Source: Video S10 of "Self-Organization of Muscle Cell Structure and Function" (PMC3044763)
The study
The authors combine a computational model with experiments on neonatal rat ventricular myocytes confined to adhesive islands of defined shape (stair, triangle, square, circle), to study how cell boundaries relate to the organisation of the contractile cytoskeleton and to contraction.

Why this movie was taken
It is part of the traction force measurements. A single spontaneously beating myocyte, cultured about 72 h, sits on a square fibronectin island on a soft polyacrylamide gel (about 3 kPa) containing 0.2 µm fluorescent beads. Beads beneath the cell were imaged at 28.1 Hz at 37°C. The movie is a computed map, not a raw image: white arrows show frame-to-frame displacement of the gel on a discretised grid (beads not traced individually), and colour gives its magnitude (blue low, red high, 0 to about 1.1 µm). The magenta line is not defined in the text; it appears to be the cell outline. One contraction-relaxation cycle is covered; the printed clock runs from 0 to 332 ms. Scale bar 10 µm.

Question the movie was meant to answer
Where, when, in what direction and how much does the substrate move as a square myocyte beats?

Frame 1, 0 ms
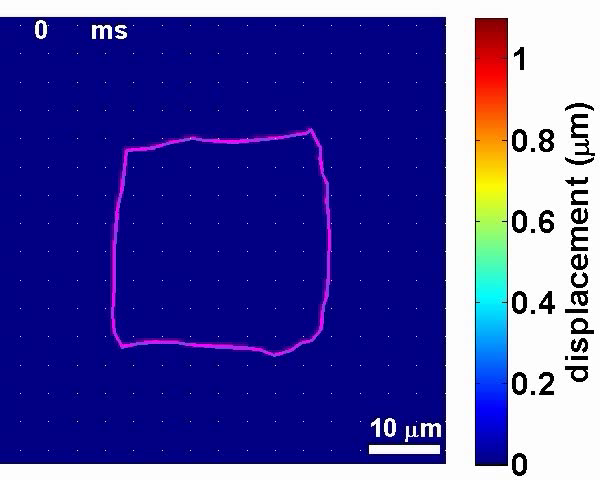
A single neonatal rat ventricular myocyte, about 30 µm across, sits between beats on a square fibronectin island, bound to a soft gel that yields when it pulls. In such cells each spontaneous action potential admits calcium, which triggers further release from the sarcoplasmic reticulum. Calcium binding to troponin then lets myosin pull on actin, and sarcomeres in series shorten the myofibrils. Integrin adhesions pass that force through fibronectin to the gel; as calcium is pumped away, cross-bridges detach and the stretched gel helps pull the cell back out. In other work on patterned cells, adhesions and myofibril ends tend to concentrate at corners, with fibres often along the diagonals. A square has no built-in long axis, so the experiment asks where this cell grips and which way it pulls.

The cell is not measurably moving its substrate now: displacement is near zero everywhere, beneath the cell and outside it, and the grid shows only points without arrows. This fits diastole, but the first frame may be zero simply because it is the reference. Nor does it mean zero force, since steady resting tension would not register as movement. The outline, with fairly straight sides and distinct corners, suggests the cell has filled its island; its myofibrils are not visible here.

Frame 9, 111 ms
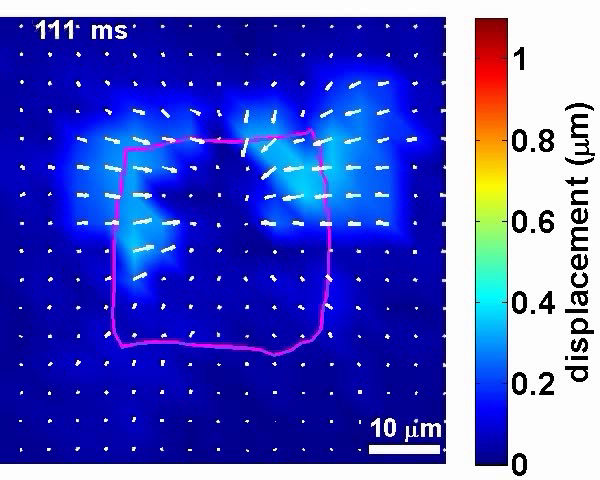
The myocyte is now contracting, having started after 74 ms, when gel movement was still no more than about 0.06 µm. It pulls the gel inward from two opposite flanks. Displacement vectors on these flanks point toward each other, reaching about 0.35 µm near the edges, while the gel between them barely moves. Opposed pulls that cancel in the middle are what shortening myofibrils anchored at both ends would produce, probably after calcium has activated their cross-bridges. Gel several micrometres outside the cell also moves inward, dragged elastically by the adhesions.

The pull is uneven. It is concentrated in one half of the square, about equally strong near the sharp corner, where vectors slant inward from both adjoining edges, and along the opposite flank to a little beyond its middle. The two corners of the other half move by about 0.1 µm or less. The cell's myofibrils or strong adhesions may therefore be biased toward the active half, running mainly flank to flank rather than equally along both diagonals. Delayed activation of the quiet half is possible too. The vectors are frame to frame, so they report how fast the gel is being drawn in, not total shortening.

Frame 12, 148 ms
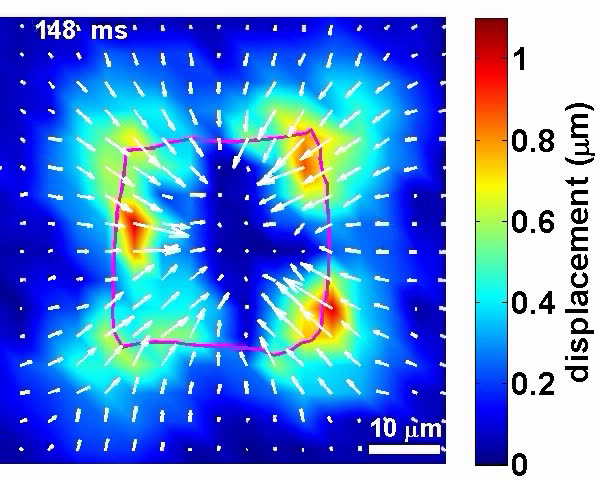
The whole myocyte is now contracting. Within one frame interval, the half that was quiet has joined in, and the gel is drawn from all four corners toward a nearly still centre. The rounded corner that hardly moved before now reaches about 1 µm, slightly more than the sharp corner at about 0.8 µm, so the suggestion that adhesions or myofibrils favour the first-active half looks wrong; late engagement fits better. A calcium wave, typically about 100 µm/s in cardiac cells, would be too slow to cross the cell in 37 ms. Slightly staggered calcium release or uneven take-up of slack is more likely, though neither is visible here.

Vectors at the corners run largely along the diagonals, while three edges move little at their midpoints, as expected if myofibrils end mainly in corner adhesions. The exception is a flank pulling about 1 µm straight inward near its middle, probably through strong adhesions there. Opposing pulls balance at the centre, and surrounding gel is dragged inward.

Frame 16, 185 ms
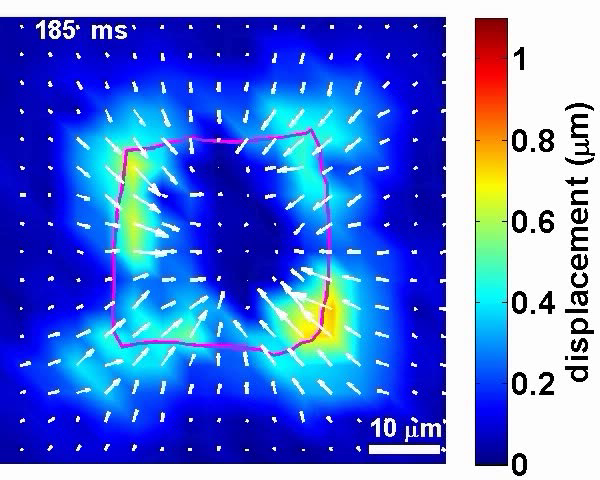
The myocyte is still shortening, but more slowly. Vectors point inward all round a balanced centre, and because each shows movement since the previous frame, shorter vectors mean slower contraction rather than a return toward rest. The average inward step beneath the cell falls from about 0.38 to 0.28 µm, while summed steps now reach about 0.8 µm on average and nearly 1.8 µm at the rounded corner. Slowing is expected as the stretched gel resists more and the sarcomeres shorten, and calcium may already be returning to the sarcoplasmic reticulum; gel movement alone cannot separate these.

The slowing is uneven. The sharp corner, among the first regions to pull, slows most, from about 0.85 to 0.45 µm per interval, while the rounded corner keeps about 0.7 µm. Slightly staggered activation would produce that difference. Early engagement does not always mean early slowing, however: the strongly pulling flank drops from about 1 to 0.6 µm, but its pull now spreads into the neighbouring corner of the first-active half, which keeps its speed at about 0.65 µm.

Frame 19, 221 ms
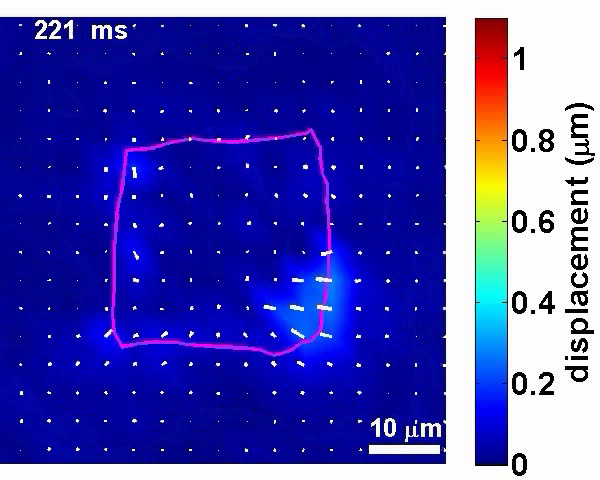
The myocyte is near peak shortening, and its movement of the gel has almost stopped: the average inward step beneath the cell drops from about 0.28 to 0.04 µm within one frame interval. Because the vectors are frame to frame, stillness here means the gel is being held inward, not that it has been released. Summed steps leave it displaced by about 0.8 µm on average and by about 2 µm at the rounded corner. Myofibril tension and gel resistance are probably briefly balanced, so the cell is pulling on the gel about as hard as it will in this beat although the map looks nearly as quiet as at rest.

The rounded corner stops last. Gel there still moves inward by roughly 0.25 µm, down from about 0.7 µm, and more straight across the cell than along the diagonal, while the sharp corner is practically still. The rounded corner also engaged late, so its activity is probably slightly delayed relative to the sharp corner, though slower local calcium removal could also prolong it.

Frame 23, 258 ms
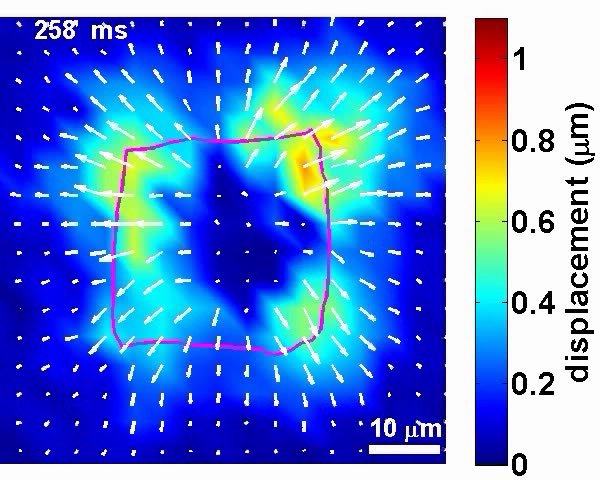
The myocyte is now relaxing: calcium is presumably being pumped back into the sarcoplasmic reticulum, cross-bridges are detaching, and the stretched gel is pulling the cell back out, probably helped by elastic proteins such as titin. Vectors have reversed all round the cell and point outward from a still centre, with the surrounding gel following. All regions have begun to release within this one interval, which undoes about two fifths of the average inward displacement.

Recoil broadly follows the grip pattern of contraction, roughly diagonal at the corners and straight outward at the strongly pulling flank (about 0.6 µm). The sharp corner, which began and stopped shortening early, recoils most, by about 0.8 µm in one interval, or roughly 20 µm/s. The late-stopping rounded corner reaches only about 0.5 µm, in keeping with slightly staggered activity. Summed inward steps at the sharp corner were roughly 1.5 µm, so its return is still incomplete.

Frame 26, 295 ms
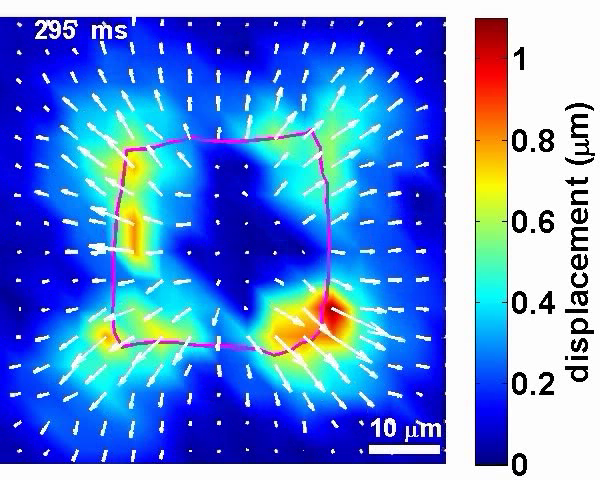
The myocyte continues to relax, and the fastest release has shifted across the cell. All four corners still move outward around a quiet centre, but the sharp corner slows from about 0.8 to 0.5 µm per interval, while the rounded corner doubles to about 1 µm, or nearly 30 µm/s. The neighbouring late corner also speeds up, to roughly 0.75 µm. Earlier release at the sharp corner than at these two late-engaging corners fits slightly staggered activity, perhaps through small local differences in calcium release and removal. The rounded corner was also pulled in furthest, so larger elastic energy stored in the gel could add to its fast recoil.

Engagement order does not predict release everywhere. The strongly pulling flank and the corner it shares with the first-active half engaged early, yet they too speed up, to about 0.8 and 0.7 µm, so early release is particular to the sharp corner. Summing the steps seen so far, about five sixths of the average inward displacement has been undone, and both the sharp and the rounded corner have roughly 0.3-0.5 µm left.

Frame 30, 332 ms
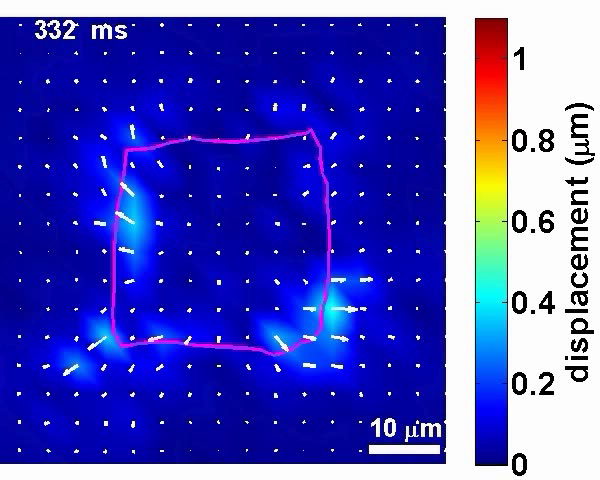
The myocyte is finishing relaxation: most of the gel has almost stopped moving, as expected once cross-bridges have largely detached and the gel's stored elastic energy is nearly spent. The sharp corner, one of the first regions to engage, settles first, falling from about 0.5 to 0.1 µm per interval. Gel still creeps outward by about 0.4 µm at the rounded corner and 0.3 µm at its late neighbour, but also by about 0.3 µm at the strongly pulling flank, which engaged early. Late settling therefore marks the strongly moving sites other than the sharp corner, not simply the late half; slower final cross-bridge release there could contribute. Gel at the rounded corner moves mostly straight outward, retracing the cross-cell direction of its last inward pull.

Summed steps leave only about 0.05 µm of the 0.8 µm average inward displacement, though 0.2-0.5 µm remains at some points near the sharp corner. Adhesions probably held and the gel recoiled elastically. Most of the recoil was complete within about 75 ms of peak shortening. Stillness now marks a return toward diastole, not zero force, since steady resting tension stays invisible.

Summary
A spontaneously beating cardiac myocyte grips its square island and pulls the gel toward its centre, then lets it spring back. In such cells calcium release activates myosin, myofibrils shorten, and integrin adhesions pass the force to the gel; here only gel movement was measured. Almost nothing moves up to 74 ms. By 111 ms one half of the cell is pulling inward. At 148 ms all four corners and one flank pull, at up to about 1 µm per interval, around a nearly still centre. Shortening slows at 185 ms and nearly stops at 221 ms, at peak contraction, with the rounded corner last. At 258 ms the vectors point outward all round as cross-bridges presumably detach and the stretched gel recoils, fastest at the sharp corner; at 295 ms the rounded corner and the flank recoil fastest. By 332 ms the gel is almost still. Averaged beneath the cell, inward steps sum to about 0.8 µm and all but about 0.05 µm is recovered, so the gel behaved largely elastically and the adhesions probably held.

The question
The movie answers this clearly for direction and interval-by-interval movement in this cell, and partly for total displacement. Movement concentrates at the corners, roughly along diagonals, and at one flank that moves straight across the cell (148 and 258 ms). It is inward from 111 to 185 ms, nearly absent at 221 ms, and outward from 258 ms, fading by 332 ms. Peak steps are about 1 µm. Because arrows are frame to frame, total excursion must be summed: roughly 1.5 µm at the sharp corner and 2 µm at the rounded one and at the flank. About 95% of the average shortening was complete by 185 ms, and about 84% of the recoil took place between 221 and 295 ms. In a bright-field recording of what appears to be the same cell (Video S8), the cell corners travel further, about 3-4 µm, so the gel map does not give cell shortening. Resting tension, force and the generality of this pattern are not shown; one beat at about 37 ms per step limits timing. A final map at 369 ms is blank, perhaps only as a placeholder.

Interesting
First, the sharp corner engages, slows and releases before the rounded corner (111, 185, 258 and 295 ms). This is not a rule for whole halves: the flank engages early too, yet recoils fastest at 295 ms and still moves at 332 ms. Uneven calcium release, or differences in slack and adhesion, could be the cause. I am fairly sure of the order in this beat, unsure of the cause and of whether it repeats: in Video S8 all four corners move in and out nearly together. Fast calcium imaging with traction mapping over many beats would test it.

Second, one flank pulls near its middle, but the middle of the opposite edge is quiet at 148 ms; that side moves mainly at its two corners. Myofibrils may fan from one flank adhesion to two corners. The pattern is clear, the architecture a guess. Staining actin, α-actinin and vinculin in the same cell would show it.

Third, gel at the rounded corner changes direction during the beat. It is drawn in nearly diagonally at 148 ms and more straight across the cell at 221 ms; it leaves more along one edge at 258 ms and straight across at 332 ms. The cross-cell pull thus seems both to end and to release last. Two myofibril sets with slightly different timing could explain this. My confidence is low, because the late steps are small; faster imaging or laser cutting of one fibre set would help.

